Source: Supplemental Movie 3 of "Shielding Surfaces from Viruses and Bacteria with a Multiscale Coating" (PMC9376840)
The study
The authors spray steel with a rough, water repellent coating (a polyurethane/PMMA polymer layer topped with fluorinated silica nanoparticles) and test how bacteria and viruses interact with coated and bare surfaces.

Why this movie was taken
It follows live bacteria in a droplet of growing culture placed on the coated steel; a companion movie shows bare steel. The bacteria are E. coli JM109 carrying a GFP plasmid (green). The substrate surface is coloured purple for contrast; the two-channel method collected 488 nm laser reflection alongside GFP. Single panel, confocal microscope, 20x water-dipping lens. The number at lower left runs from 0 to 15 with no printed unit; the paper describes a 15 min sequence, so it is probably minutes. Scale bar 20 µm. The match to the coated-surface movie rests on the caption, the purple colour and the 15 min span; the file number does not match the movie number. The dark and bright purple areas are not identified.

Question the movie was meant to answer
How do individual bacteria behave over time in a droplet on the coated surface?

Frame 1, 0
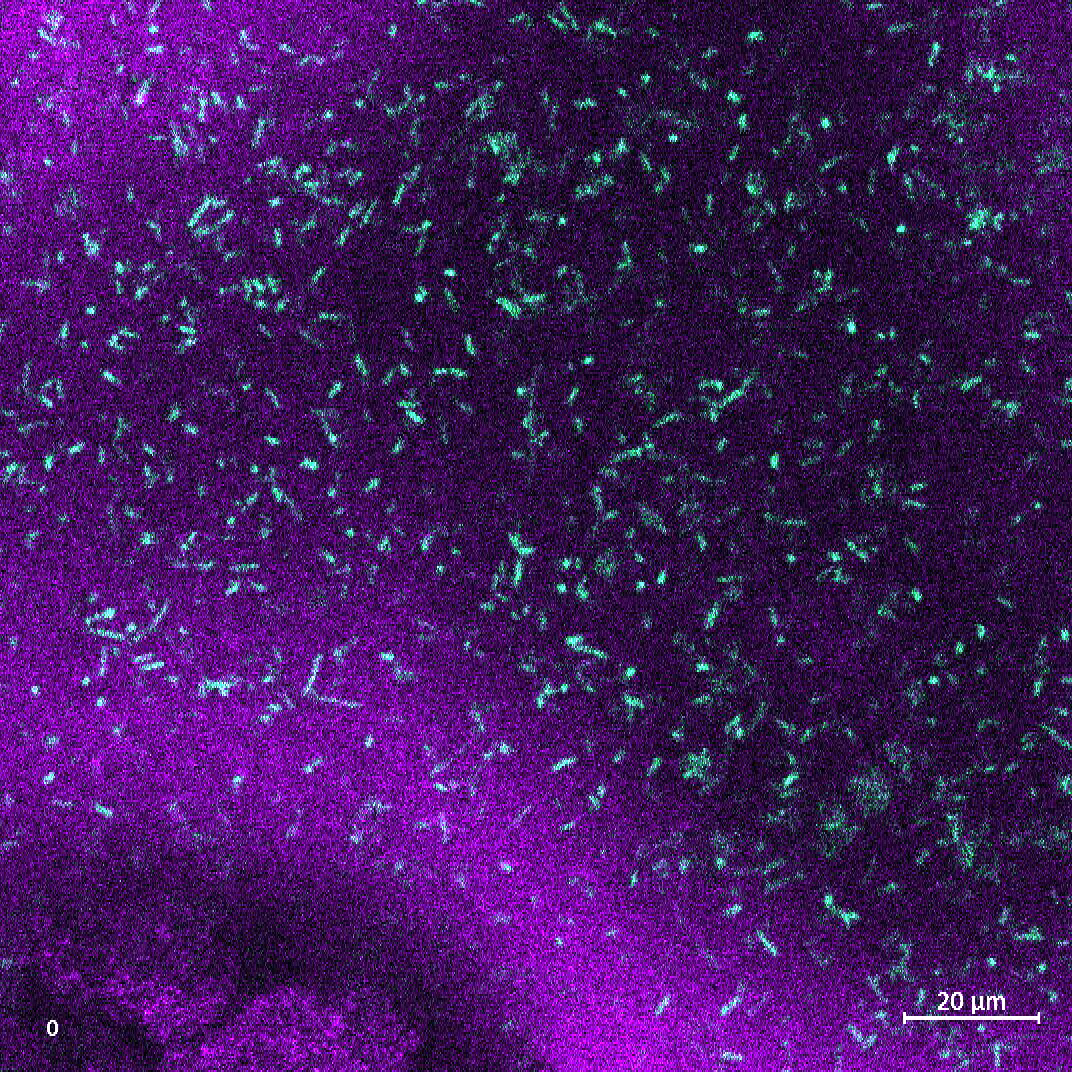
The system is a population of E. coli JM109 suspended in growth medium above a rough, water-repellent coating. Each cell carries a GFP plasmid, so its cytoplasm marks its position, although GFP alone does not prove that the cell is alive. On other surfaces, E. coli reach the solid by diffusion, settling or swimming, touch it reversibly, and then hold on through fimbriae and other surface adhesins. Fluorinated, nanoscale roughness can interfere by trapping air, leaving cells little solid to grip. The movie tests whether individual cells stay mobile or become fixed, and whether they accumulate.

At clock 0 the bacteria are already numerous and mostly separate, with no continuous layer or large colony. Many are rods a few micrometres long, while compact spots are probably short cells or rods seen end-on. Some joined or bent shapes could be dividing pairs or neighbours that overlap. Sharp rods sit beside speckled, smeared patches, which would fit cells tumbling during the scan but also cells out of focus. Cells are sparse along the strongly reflecting band and nearly absent from the textured corner beyond it, perhaps because coating relief or trapped air excludes liquid there. One frame cannot separate attached from drifting cells.

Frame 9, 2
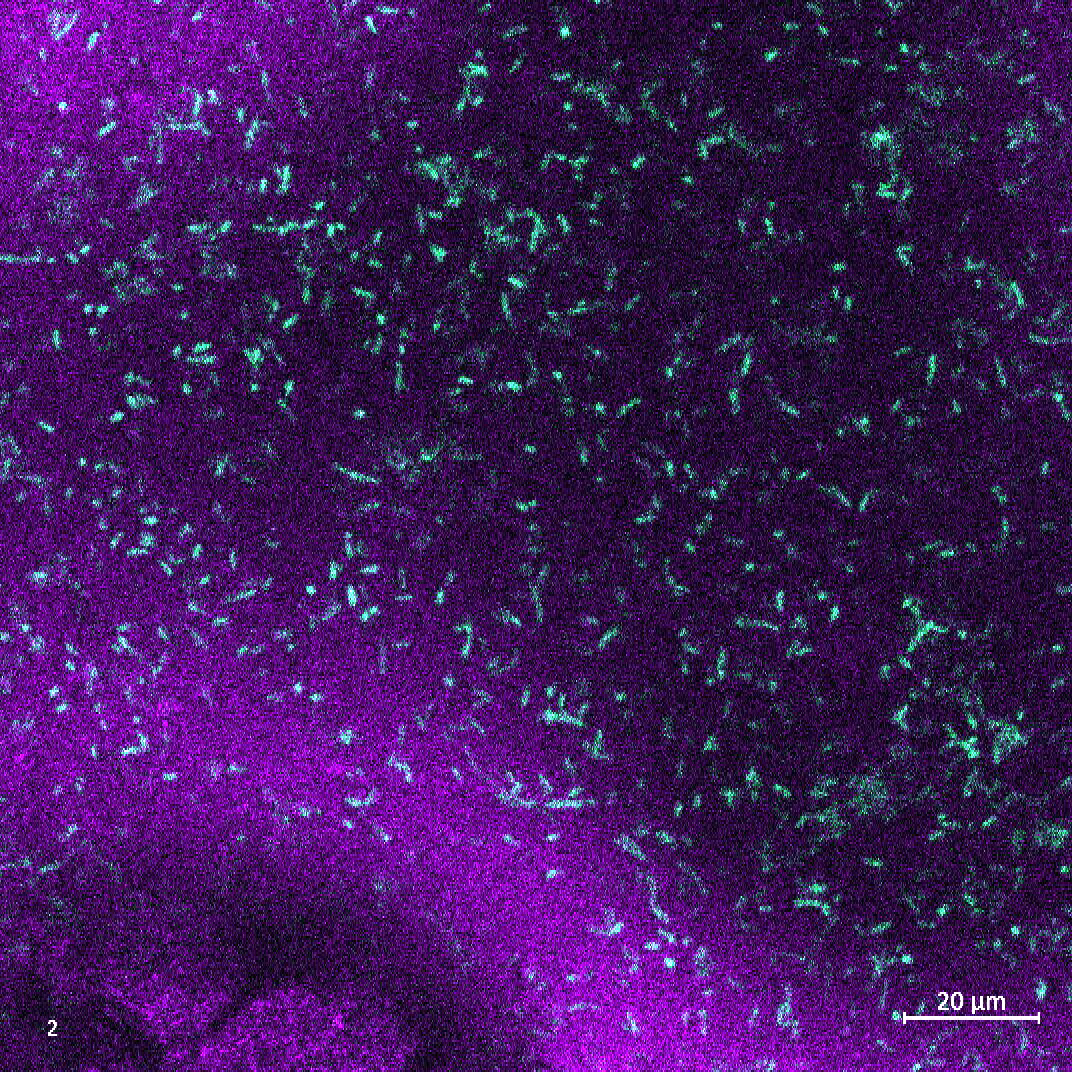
The bacterial population stays mobile. Over about two clock units the coating's reflection pattern holds its place, while nearly all the sharp rods take up new positions and orientations, and I can't match most of them from one frame to the next. Few cells can therefore be firmly anchored in this plane. Brownian diffusion alone could carry an E. coli several micrometres, or out of focus, in that time, so the turnover doesn't prove flagellar swimming; slow flow in the droplet may add to it.

Cell density looks similar, with no colony forming, so cells leaving the plane are probably replaced by others entering it.

A few speckled patches do persist. Two drift steadily, roughly 10 and 20 µm, while one near the reflecting band barely moves. That makes them more likely small clumps or debris carrying cells than the single tumbling cells suggested earlier. The stationary one could be loosely tethered. The textured corner remains nearly cell-free, consistent with lasting exclusion.

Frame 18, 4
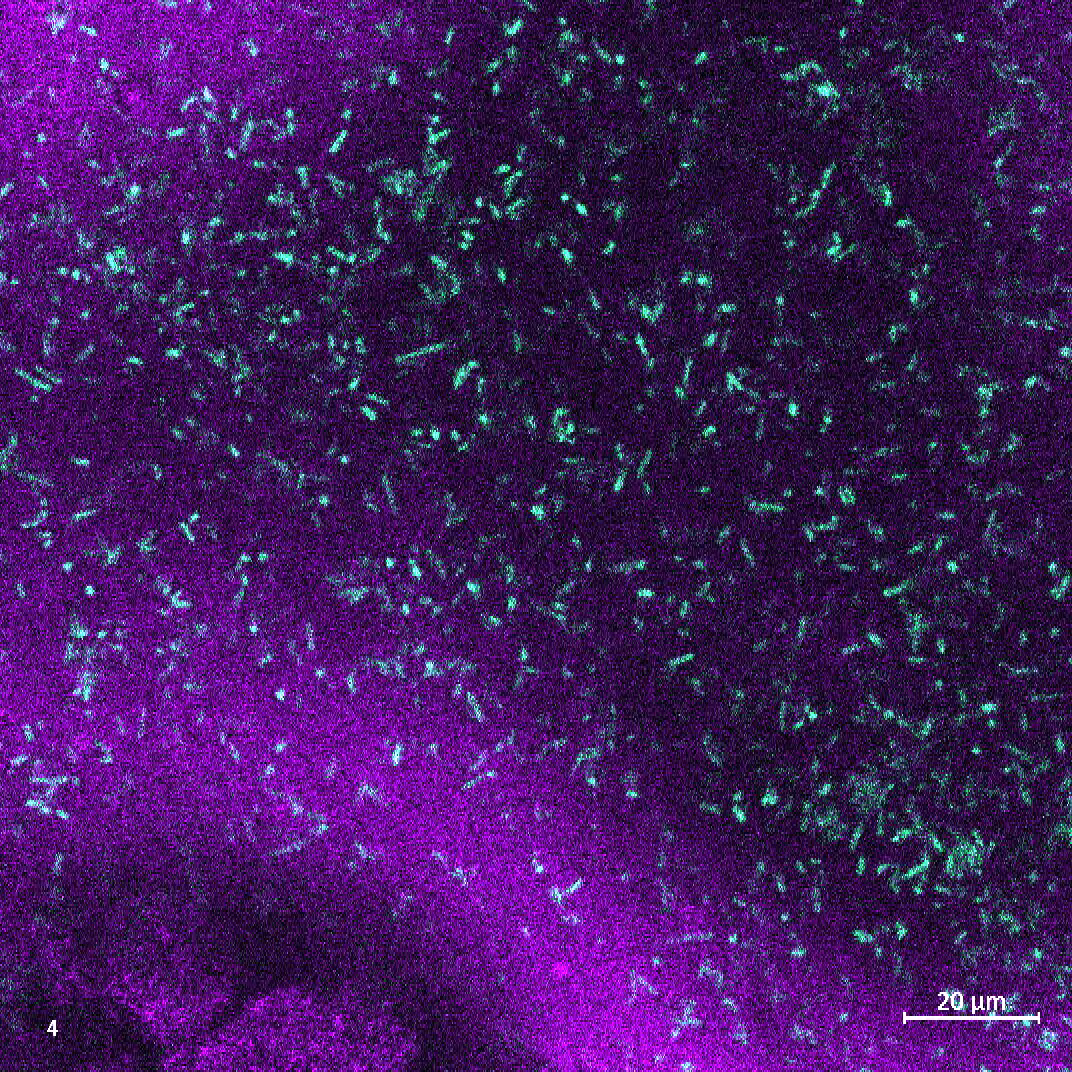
The bacteria keep exchanging through this plane, and the tracked clumps now suggest that liquid movement carries some of the population. Two clumps, one in the middle of the field and one near the far end of the reflecting band, drift almost in parallel toward the band, each roughly 20 µm in two clock units. That is too far and too steady for diffusion of objects this size, so slow flow in the droplet is likely. Other clumps move only about 5-10 µm, in other directions, so the flow probably varies with place or height above the coating.

The patch beside the band still holds its position while a drifting clump passes within about 15 µm, which strengthens the case that it is tethered or resting on the coating. Single rods remain untraceable, so swimming can't be separated from diffusion and flow. There is still no colony. The area covered by GFP signal is up by about a tenth, too little to stand out by eye, and two units would be too short for much growth.

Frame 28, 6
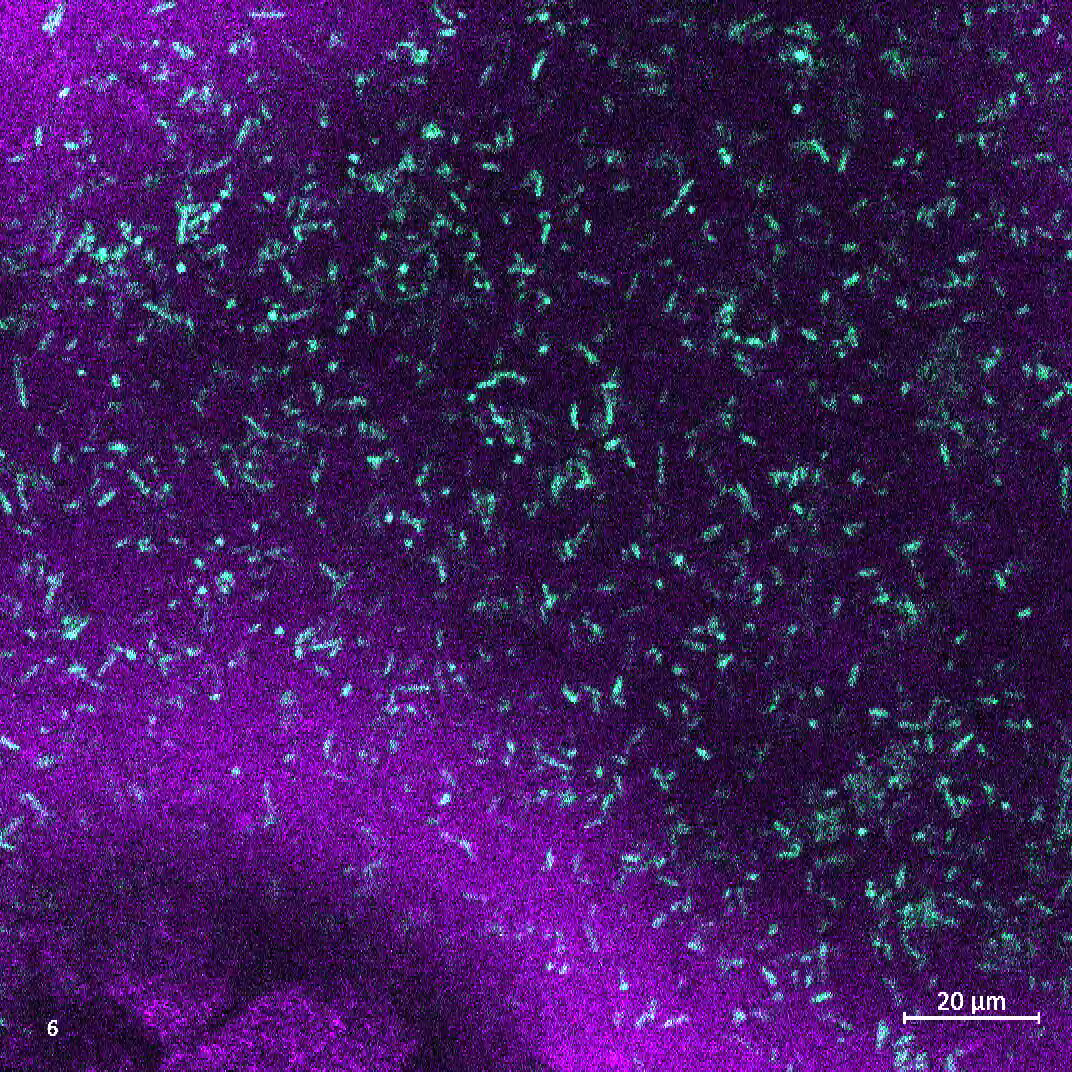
Most bacteria still show no sign of settling, but a few are staying in place. In the population at large, nearly every sharp rod is again somewhere new or gone from the plane. In the strongly reflecting corner beyond the band, about one GFP-marked object in ten still overlaps its earlier place, roughly three times what chance would give, and one bright rod there has signal at its site throughout. On the band beside the textured corner, a rod with a stable upright tilt slides only about 2-3 µm over the later images, which hints at a loose hold. No colony forms, but GFP now covers about a quarter more area than at clock 0, so cells are slowly gathering in this plane.

The clumps argue against one uniform stream. The clump near the far end of the band continues toward it but covers only about 11 µm, roughly half its earlier pace. A bright cluster on the side away from the band creeps about 6 µm the opposite way. A more diffuse patch seems to move further, also away from the band. Slow recirculation, perhaps driven by evaporation, is plausible, although diffusion or swimming cells carried in a clump could contribute.

The patch beside the band still barely moves as its neighbour departs, so it is probably held or resting on the coating. The textured corner remains nearly cell-free.

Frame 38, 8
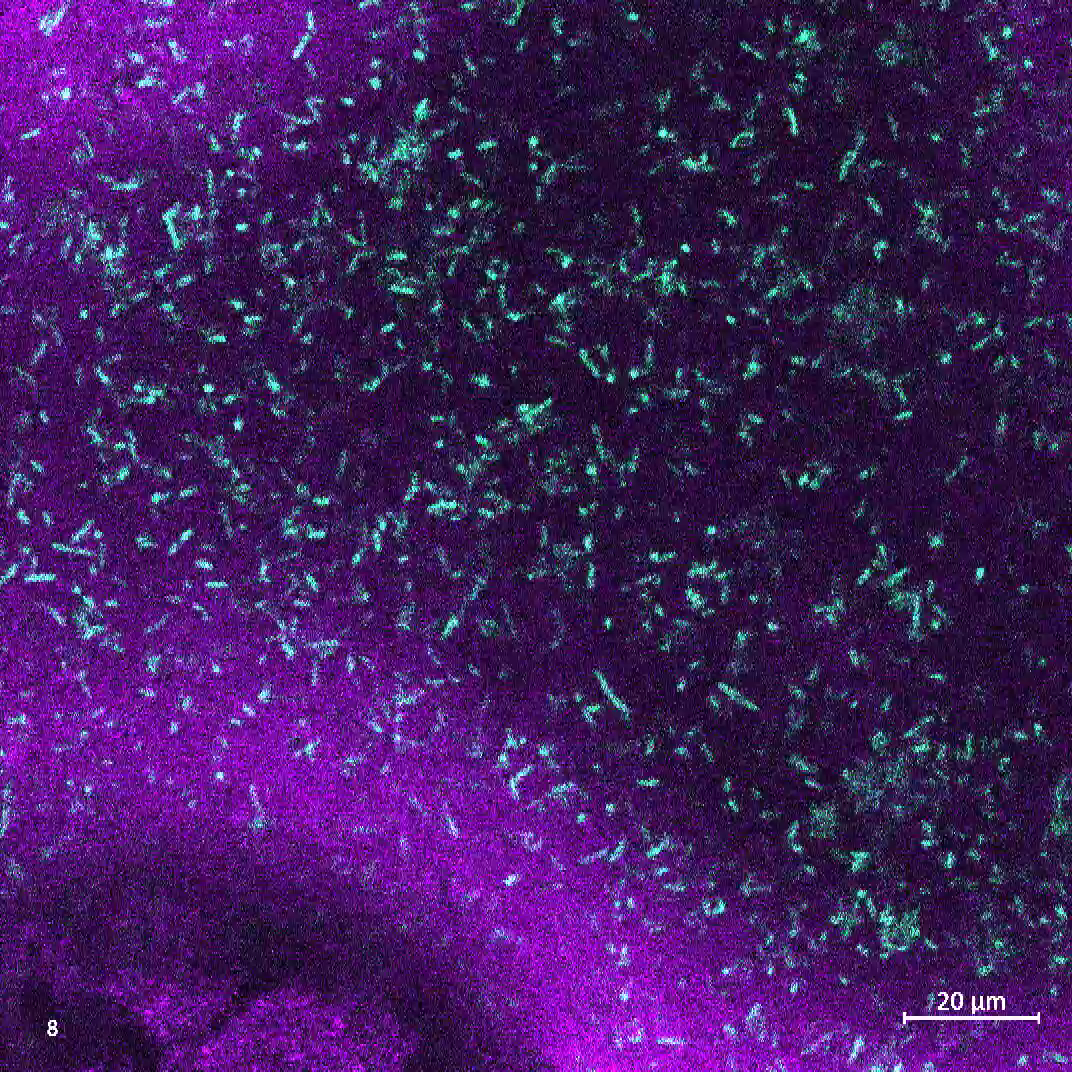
A few individual cells are clearly retained, while most of the bacterial population stays mobile. One rod on the reflecting band beside the textured corner keeps its orientation throughout the interval, shifting only about 2 µm. Another, in the bright corner farthest along the same side, also stays, and about one in eight objects around it keeps its place, against one in thirty expected by chance. Free diffusion would normally reorient an unattached rod within seconds, so the band cell is probably tethered or wedged against the coating. GFP cannot show which, or whether adhesins hold it.

The drifting clumps suggest weakening or uneven liquid motion. The clump near the far end of the band moves only about 3 µm, compared with 20 and then 11 µm before, so it may be leaving the flow or settling. The diffuse patch still travels roughly 15 µm away from the band, slowing late. The patch beside the band stays put.

Sharp rods in the central population keep turning over and no colony forms. The plane is filling, though: GFP covers about 40% more area than at clock 0, while isolated cells are no brighter, so more cells have arrived here or divided.

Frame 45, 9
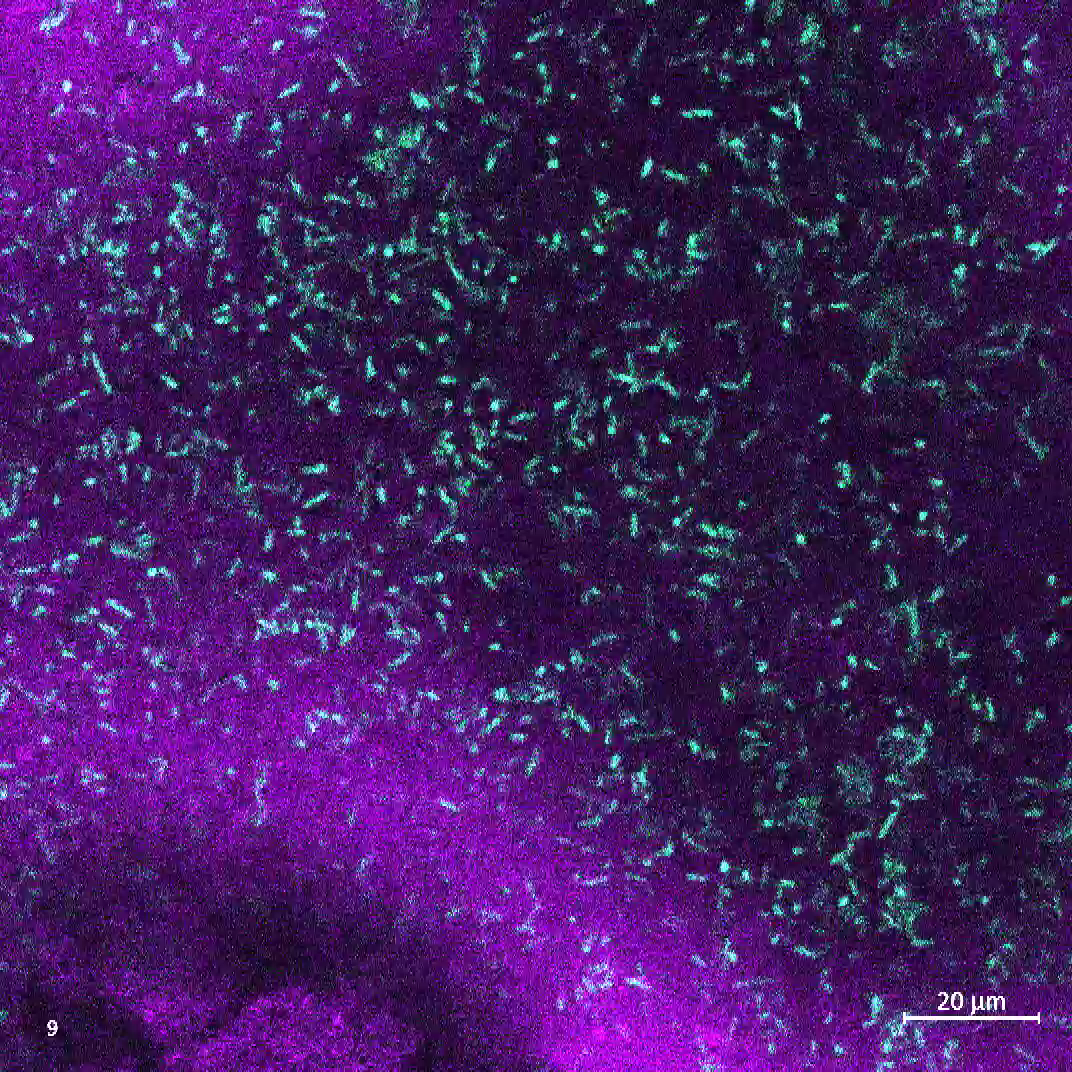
A retained minority persists while most bacteria keep moving. The rod on the reflecting band is still in place after about three clock units. Its end nearer the textured corner stays put, while the rest now looks wavy and extends further. That would fit a cell held at one end and wobbling, although a second cell passing over it could look similar. The cell in the far bright corner also remains. Retention may be spreading a little: along the field edge opposite that corner, several GFP-marked spots now persist where almost none did before clock 6, though some of these could be clumps that have stalled. In the central population, sharp rods turn over too completely to match.

The clumps hardly travel: those I can still recognise stay within about 5 µm, and the diffuse patch mainly broadens late rather than continuing its course. This supports weaker flow near these clumps, or some of them resting on the coating. Single cells still exchange, so their turnover probably doesn't depend on that drift; diffusion, perhaps with swimming, could sustain it. No colony forms, although the area covered by GFP continues to rise, to about one and a half times that at clock 0.

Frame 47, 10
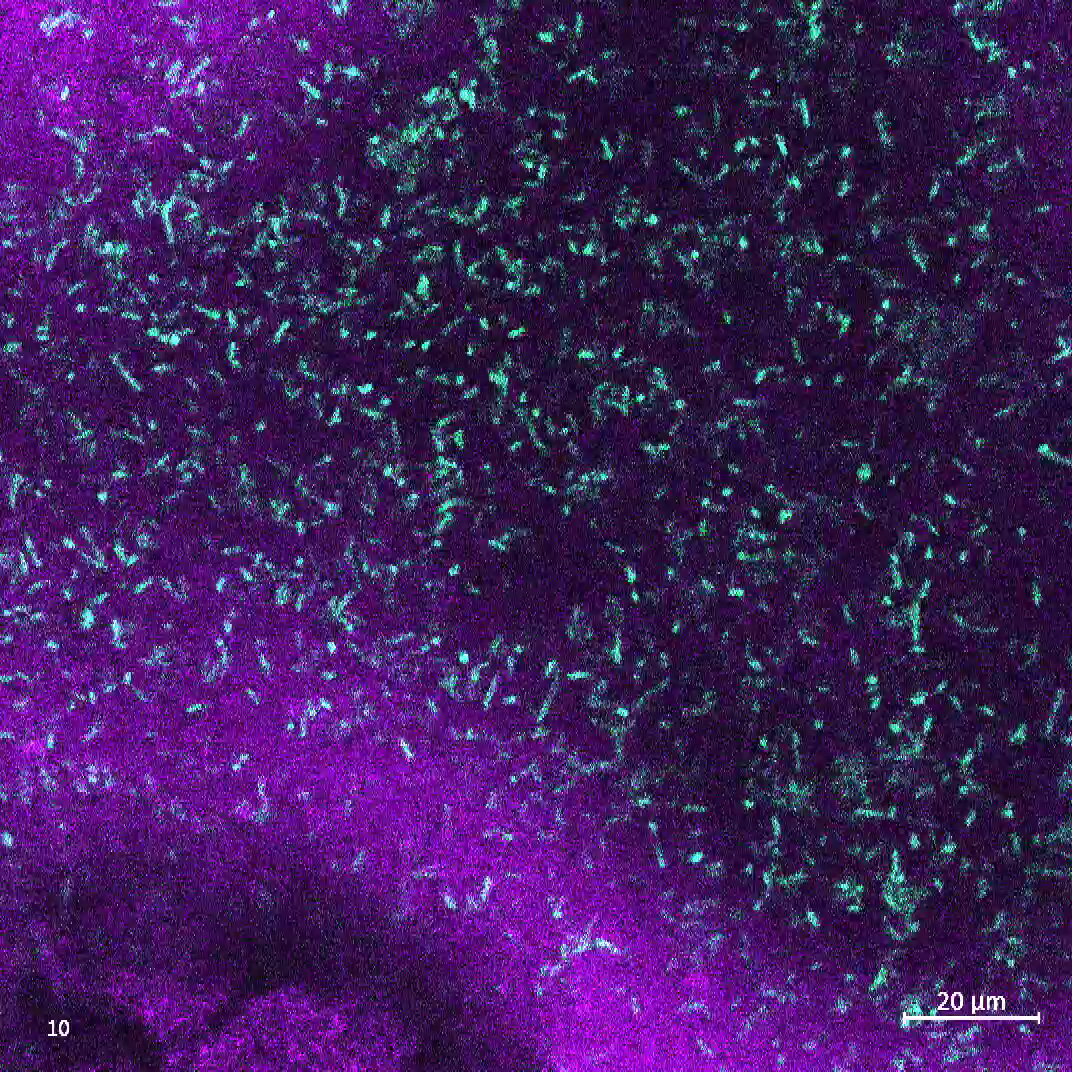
The bacterial population keeps exchanging, and the few retained cells remain exceptions. The rod on the reflecting band persists with its end nearer the textured corner in the same spot, but its outer part now looks shorter than at clock 9. A free end that changes around a fixed one favours tethering at one pole, although a second cell that passed over and left would look similar. The cell in the far bright corner shifts only about a micrometre, and a fainter cell nearer the textured corner may also be held. In the denser central population, sharp rods are almost all rearranged and I can't match them between frames.

The diffuse patch shifts roughly 6 µm, but back the way it came, so the slow liquid motion has probably reversed rather than merely paused. The clump near the band's far end moves about 3 µm away from that end, which fits the same reversal, and the patch beside the band stays put. No colony forms, and density is level over this short interval, though GFP still covers about half as much area again as at clock 0.

